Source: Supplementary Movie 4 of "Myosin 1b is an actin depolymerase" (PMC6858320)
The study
The authors use gliding assays with purified proteins, no cells, to ask whether the motor myosin 1b (Myo1b) influences actin filament dynamics. Motors are fixed to glass or bound to a fluid lipid bilayer, and single filaments are followed by TIRF microscopy. A filament has two different ends, barbed (plus) and pointed (minus).

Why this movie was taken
To examine the pointed end, using a fiducial point on the filament as reference. Rabbit muscle actin (0.6 µM G-actin, 10% labelled with Alexa594) is supplied over full-length Myo1b anchored to the coverslip by an antibody at about 8000 motors per µm², with 2 mM ATP. Assay buffer contains 0.3% methylcellulose to keep filaments in the TIRF field. Single grayscale panel: bright lines are labelled actin; the motors are not shown. The fixed white arrow marks the initial position of the analysed filament. The clock at top right is in seconds, 0 to 100, one image per 10 s. Scale bar 5 µm.

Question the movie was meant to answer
How do the position and length of the marked filament change over time, and does anything change at its pointed end?

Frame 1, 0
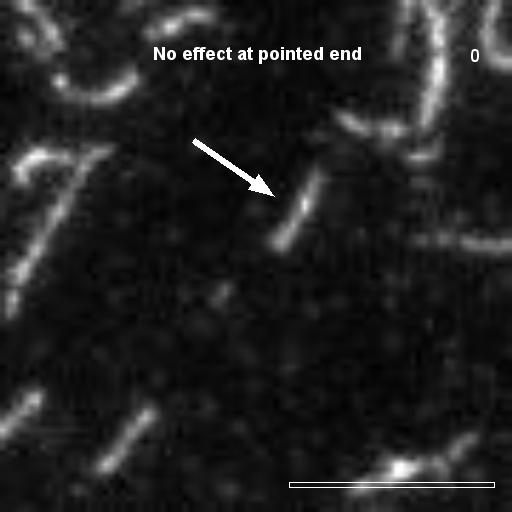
Myo1b molecules fixed to the glass bind actin filaments, hydrolyse ATP and walk toward the barbed end. Because the motors cannot move, a filament should instead glide with its pointed end leading. Meanwhile the filament exchanges subunits with the 0.6 µM G-actin around it. In other work, that concentration lies well above the barbed end's critical concentration (about 0.1 µM) and close to the pointed end's (about 0.6 µM; values tabulated in PMC4375888), so without motors the barbed end should elongate while the pointed end barely changes. The experiment asks whether Myo1b pulling alters that exchange, and at which end. Gliding moves both ends, so only distances measured from a mark within the filament can separate transport from subunit gain or loss.

At time 0 the marked filament is straight and about 2 µm long, lying just beyond the arrow tip. A brighter spot sits well off its middle, about 0.75 µm from the end nearer the upper-right strands and 1.3 µm from the other. It is probably a chance cluster of Alexa594-labelled subunits, since only a tenth of the actin is labelled, and it could serve as the fiducial point. Neighbouring filaments, some strongly curved, also lie within the TIRF field, held near the motors with methylcellulose's help. A single image reveals neither gliding nor polarity, so which end is pointed must come from the direction of movement. The caption's "no effect" is the authors' conclusion, still to be tested.

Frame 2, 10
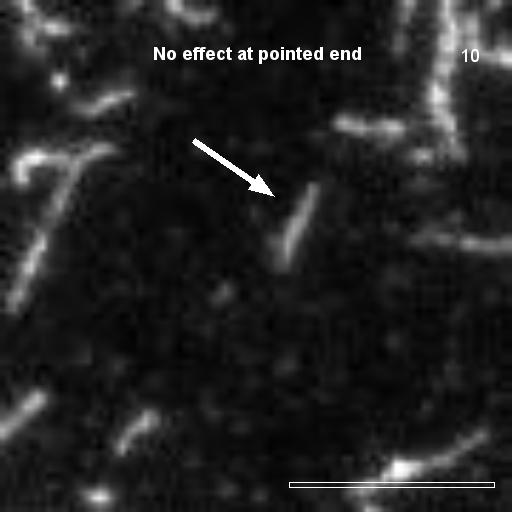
Myo1b is now gliding the marked filament. Both ends have shifted in the same direction along its axis, away from the arrow, by about 0.3 to 0.4 µm in 10 s, or 30 to 40 nm/s. That pace fits a slow class I myosin; about 50 nm/s is reported for unbranched filaments on Myo1b (PMC7522023). A small spot nearby and some neighbouring filaments stay in place, so stage drift cannot explain the shift. Because fixed motors walk toward the barbed end, the leading end is probably the pointed one and the trailing end the barbed one. The leading tip has a faint double beside it, as if it swung during the exposure while finding motors off the old track.

The filament's length remains about 2 µm, so any subunit gain or loss is too small to resolve over one interval. The bright spot is smeared out in this image, probably because the filament moved during the exposure, so this step shows transport but cannot assign growth or loss to either end.

At lower left, a short filament's visible length fell from about 2.1 to 1.4 µm while its upper end stayed in place. Its lower part probably lifted out of the TIRF field, though breakage or subunit loss is not excluded.

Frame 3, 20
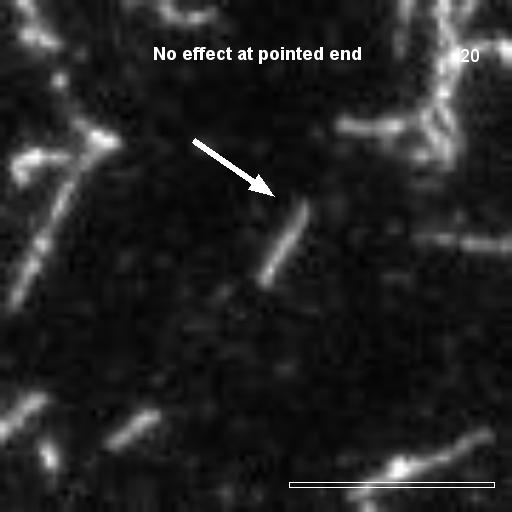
Myo1b keeps transporting the marked filament in the same direction, leading end first. It advanced about 0.6 µm, somewhat further than in the previous step, while the bright spot near the upper-left filaments stayed put. Two consecutive steps in one direction strengthen the case that the leading end is the pointed one, though polarity is still inferred from motor direction. The filament also turned back by about 7° to its heading at time 0, into the place where the faint haze lay in the last frame; that haze was probably its loose tip swinging between motors. The trailing part follows nearly the same track.

Length is still about 2.1 µm, within measurement error. A weak brightening lies about 0.8 µm from the trailing end and 1.3 µm from the leading one, where the spot lay at time 0, but a brighter patch near the leading tip makes this identification tentative. On that reading, neither end has visibly gained or lost subunits.

Elsewhere, a short filament has turned and now meets the end of a long one. The brighter corner where they touch is probably overlapping filaments rather than new polymer.

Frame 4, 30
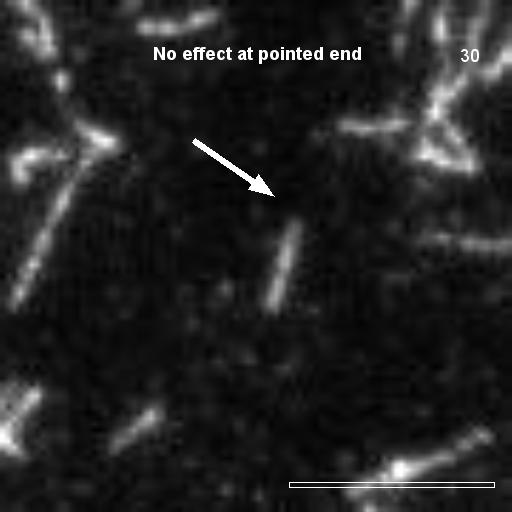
Myo1b keeps gliding the marked filament, and now the motors are steering it as well. The trailing end advanced about 0.5 µm along the filament's previous axis, close to the earlier pace, while the leading end swung off that line, turning the filament by roughly 15°. Probably the free leading tip was captured by motors to one side. At about 2 µm, actin is much shorter than its persistence length of around 10 µm, so it pivots almost as a stiff rod. The larger displacement of the leading end comes from this rotation and is not evidence of pointed-end growth.

Length is about 2.0 to 2.1 µm, with no resolvable net gain or loss. A bright region behind the middle is distinct again and lies about 1.2 µm from the leading, probably pointed, end, close to the spot's 1.3 µm at time 0. It is broad, and the dim trailing end is hard to place, so the distance behind it is uncertain, between 0.5 and 0.95 µm.

In the upper-right cluster, crossing filaments rearranged into a more open triangle, probably by gliding and bending. The short filament beside it and the long one at left barely moved, so motility varies between filaments, perhaps because some are stuck or opposed by neighbours.

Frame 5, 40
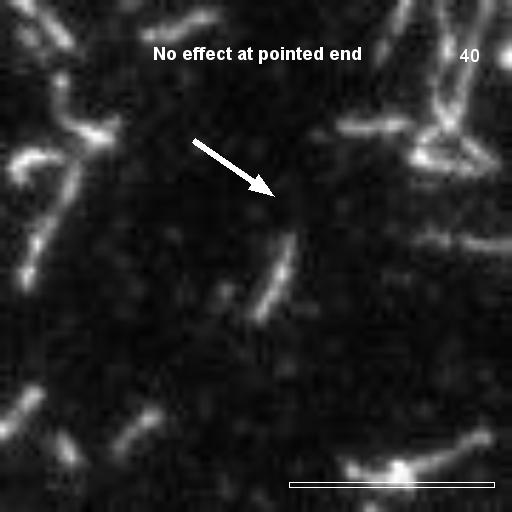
Myo1b still glides the marked filament, and its leading part has swung back the other way. The trailing end advanced about 0.4 to 0.5 µm, nearly along its previous line, while the leading half turned by roughly 13° toward the heading it held before the last turn, leaving the filament gently bent. Motors probably captured the leading tip off-axis, and those behind hold the rear on the newer path, so the filament bends instead of pivoting as a rod, as it did in the last step.

Measured along the bend, length is about 2.0 µm. The bright spot is sharp again, about 1.25 µm behind the leading, probably pointed, end and 0.6 to 0.8 µm ahead of the dimmer trailing end. Those are the distances measured at time 0, so the spot has probably travelled with the filament as a real label cluster, and neither end has resolvably gained or lost subunits in 40 s.

The long filament at left, which barely moved before, has now pulled its lower end about 0.5 µm toward the junction, where a curved segment now reaches the stationary spot. It probably glided and bent there, though subunit loss at that end is not excluded. The upper-right filaments also rearranged.

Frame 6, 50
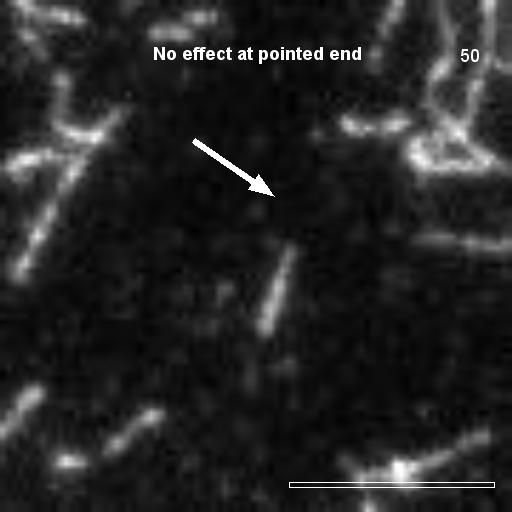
Myo1b keeps gliding the marked filament, a little more slowly, and its bend has straightened. The filament advanced about 0.2 to 0.4 µm, while the leading tip swung partly back toward the line of the rear half. Probably a motor holding the tip off-axis let go, letting the filament's stiffness restore a straight shape.

Length is about 2.1 to 2.2 µm. From published rate constants (PMC4375888), a free barbed end at 0.6 µM would add roughly 0.15 µm every 10 s, or 0.7 µm by now. This filament has gained perhaps 0.1 µm, near measurement error, so Myo1b may be restraining net growth. The bright spot still lies about 1.2 µm behind the leading, probably pointed, end, while the distance to the trailing, probably barbed, end is about 0.9 µm, the first hint that any gain is at that end.

At left, the long filament's lower end moved about 0.25 µm toward the junction while its upper end reached further beyond it, favouring gliding over subunit loss. At upper right, one strand has bowed, probably from unequal motor forces along it.

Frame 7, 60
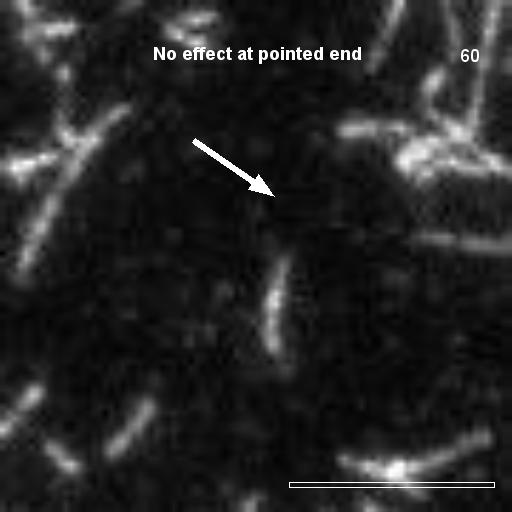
Myo1b keeps moving the marked filament, but its leading part now steers the opposite way. The filament advanced about 0.3 µm, while the leading half curved back across its earlier heading by about 17°, bending the filament into a shallow arc. Motors probably captured the free tip on the other side, so the direction of each turn appears to depend on which motors the tip meets.

The clearly labelled part measures about 2.2 to 2.3 µm along the arc, barely above the last value. The bright spot is distinct and still about 1.2 µm behind the leading, probably pointed, end; the trailing end tapers off dimly, so the distance to it is less certain, about 0.65 to 1.05 µm. A faint continuation lies ahead of the leading end. A dim spot already lay there 10 s ago, so this may be background or a tip moving during exposure and cannot count as pointed-end growth.

At upper right, the open triangle has partly collapsed as its strands were drawn together, probably by gliding. At lower left, two short filaments turned, while the long left filament advanced only about 0.1 to 0.2 µm.

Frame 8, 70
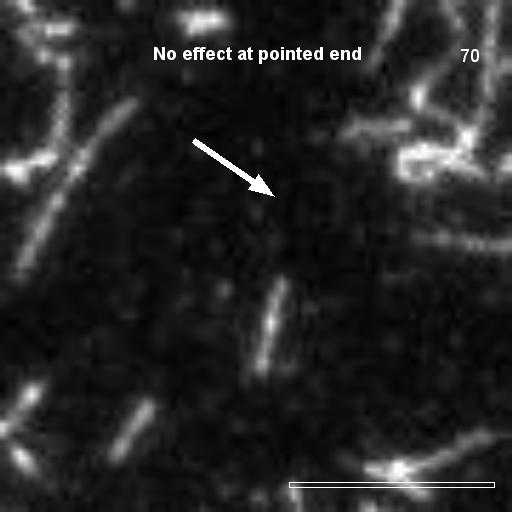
Myo1b continues to glide the marked filament, and the filament has straightened again. Both ends advanced about 0.5 µm, and the leading tip swung back across its recent arc, probably after an off-axis motor released it. The faint signal I noted ahead of the tip stayed behind, now beside the filament, which argues against pointed-end growth there.

The bright spot moved about 0.5 µm with the filament, as a label cluster built into it should. It lies about 1.2 to 1.3 µm from the leading, probably pointed, end, the same as at time 0, and about 1.0 to 1.1 µm from the trailing end, up from roughly 0.75 µm. Length is about 2.3 µm. Over 70 s the pointed end has therefore not visibly changed, while the barbed end has probably gained about 0.3 µm, far less than the roughly 1 µm expected of a free one.

At upper right, strands folded into a tight hook, and a gap opened beside it; motor forces may have buckled and broken a filament, although overlapping filaments could simply have separated. At left, the long filament parted from its curved neighbour, so their junction was contact, not a permanent link.

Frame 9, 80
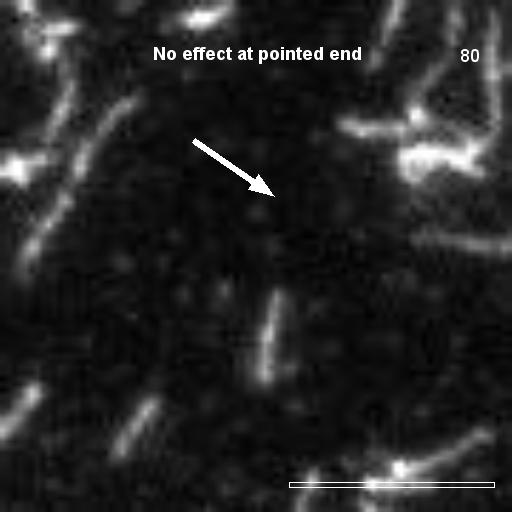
Myo1b keeps gliding the marked filament, a little more slowly this time: both ends advanced about 0.3 µm, and the filament turned only slightly, as if its motors now agree on one track. The mid-filament bright spot, though less crisp, advanced by a similar amount. It still lies about 1.1 to 1.2 µm behind the leading, probably pointed, end and 1.1 µm ahead of the trailing end. The length is about 2.2 µm, so neither end shows resolvable subunit gain or loss. The faint signal beside the leading tip stayed put again, supporting background or a separate object rather than pointed-end growth.

The long left filament kept both ends nearly in place while becoming wavier, probably because motors pushed along a filament held elsewhere. At upper right, the hook persists and its strands pack closer together, while a strand entering from the right now bends into it. That is consistent with motors buckling filaments whose advance is blocked, though overlapping filaments could look similar.

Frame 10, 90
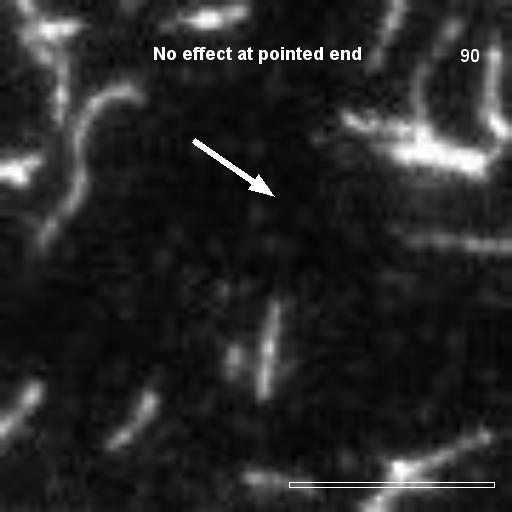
Myo1b keeps gliding the marked filament along an almost straight track. The trailing end and the mid-filament bright spot each advanced about 0.3 µm, and the leading, probably pointed, end about 0.4 µm. The spot remains about 1.1 µm from the trailing end and lies 1.2 to 1.3 µm from the leading end, a difference too small to call pointed-end growth. Length is about 2.4 µm, whereas unhindered barbed-end growth should have added over 1 µm by now. A new dim spot beside the leading half is probably a short filament or oligomer settling into the TIRF field.

The long left filament gives the clearest sign of motor force. Its lower end moved about 0.8 µm while its upper end stayed put, and the middle buckled into an S. Contour length stayed near 5 µm, so it was pushed against a held end without visibly losing subunits. At upper right, a strand's far end advanced while its near part kinked sharply, and the hook collapsed into a compact bar, probably by similar jamming.

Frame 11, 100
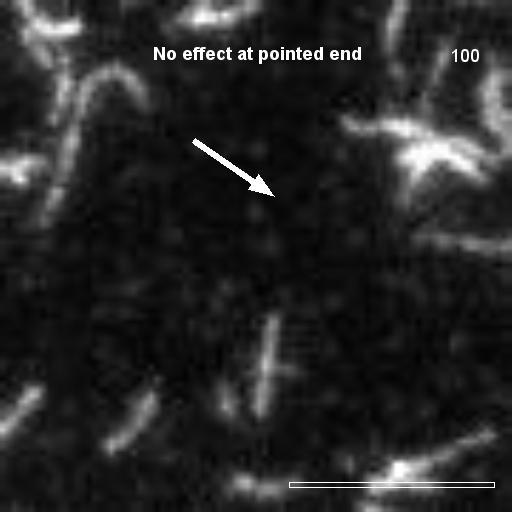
Myo1b is still gliding the marked filament along its nearly straight track. The trailing end, bright spot and leading, probably pointed, end advanced about 0.3, 0.4 and 0.45 µm. Across all 100 s the spot stayed 1.15 to 1.35 µm behind the leading end wherever it could be seen, while its distance from the trailing end rose from about 0.75 to 1.1–1.25 µm. The pointed end therefore shows no resolvable gain or loss, and the roughly 0.4 µm gained lies at the trailing, probably barbed, end. That is about 4 to 5 nm/s, or 1.5 to 2 subunits per second, against the 1.5 µm in 100 s expected of a free barbed end. This movie has no motor-free filament, but in a companion movie one without Myo1b, at 0.2 mM ATP, grew about 1.3 µm per 100 s at one end only. The comparison fits Myo1b slowing barbed-end growth.

The dim neighbour now looks elongated and moved about 1 µm in a similar direction, more than twice the marked filament's step, so whether it glides or drifts is unclear. At left, the long filament's lower end moved up 0.5 µm while its upper tip shifted only about 0.15 µm. The S gave way to a single high arch behind a front that still seems held. At upper right, the compact bar opened again, so it was crowded filaments, not a permanent bundle.

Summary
Myo1b fixed to the glass uses ATP to walk toward actin's barbed end, so filaments should glide pointed end first while exchanging subunits with the surrounding 0.6 µM G-actin. The marked filament glided from 0 to 100 s without reversing, covering nearly 4 µm at about 40 nm/s. Its leading, probably pointed, tip swung to alternate sides, by 7 to 17°, until 70 s and then kept a nearly straight track. Motors probably captured and released the tip while those behind guided the rest. The filament lengthened from about 2.0–2.1 to 2.4–2.5 µm. Measured from a bright spot inside it, the gain lies at the trailing, probably barbed, end. From published rates (PMC4375888), a free barbed end would have added about 1.5 µm, and a filament without Myo1b in a companion movie, at 0.2 mM ATP, added about 1.3 µm per 100 s, so barbed-end growth was probably slowed about threefold. The authors' later paper describes Myo1b as an actin depolymerase (PMC7522023).

Other filaments met different mechanical fates: the long left one buckled at 90 s and arched into a hook by 100 s, the upper-right strands crowded together, and the horizontal one at right stayed in place.

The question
The movie answers this for large effects. Frames 0, 30, 50, 80 and 100 show steady gliding. The spot, visible at 0 s, tentative at 20 s and clear from 30 s, stayed 1.15–1.35 µm behind the leading end, while its distance from the trailing end rose from about 0.75 to 1.1–1.25 µm. The pointed end therefore shows no resolvable change while the barbed end gains about 0.4 µm. The limits are real. Polarity is inferred from motor direction, the spot is smeared at 10 s, the trailing end is dim enough to blur its position by up to 0.4 µm in some frames, and at 100 s a stationary faint object touches the spot. An error of 0.1 µm over 100 s is about 0.4 subunits per second. Moreover, 0.6 µM is close to the pointed end's critical concentration, so little net change is expected there anyway: a strong loss or gain is excluded, but an equal slowing of gain and loss would be invisible.

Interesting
First, the leading tip swung from side to side. Random capture by motors could steer filaments, with the longer free tips at low motor density wandering more. I am fairly sure of the turning, less of the cause. Varying motor density and measuring path curvature would test it.

Second, the horizontal filament at right neither glided nor visibly extended at its one visible end. If that end is barbed, bound motors might restrain growth without transport; if pointed, little growth is expected. My confidence is low, because polarity is unknown and the other end is out of view. Polarity marking, a no-ATP condition and bare glass would separate these.

Third, the left filament's front tip moved only about 0.25 µm from 70 to 100 s while its rear advanced over 1 µm, so the shaft buckled and then arched. Motor force against a held front is likely. Its contour rose from roughly 5.0 to 5.1 µm at 90 s and 5.5 µm at 100 s; real growth is uncertain because bends and overlaps affect the measurement. Two-colour filaments imaged faster could show whether bending or compression alters subunit exchange.

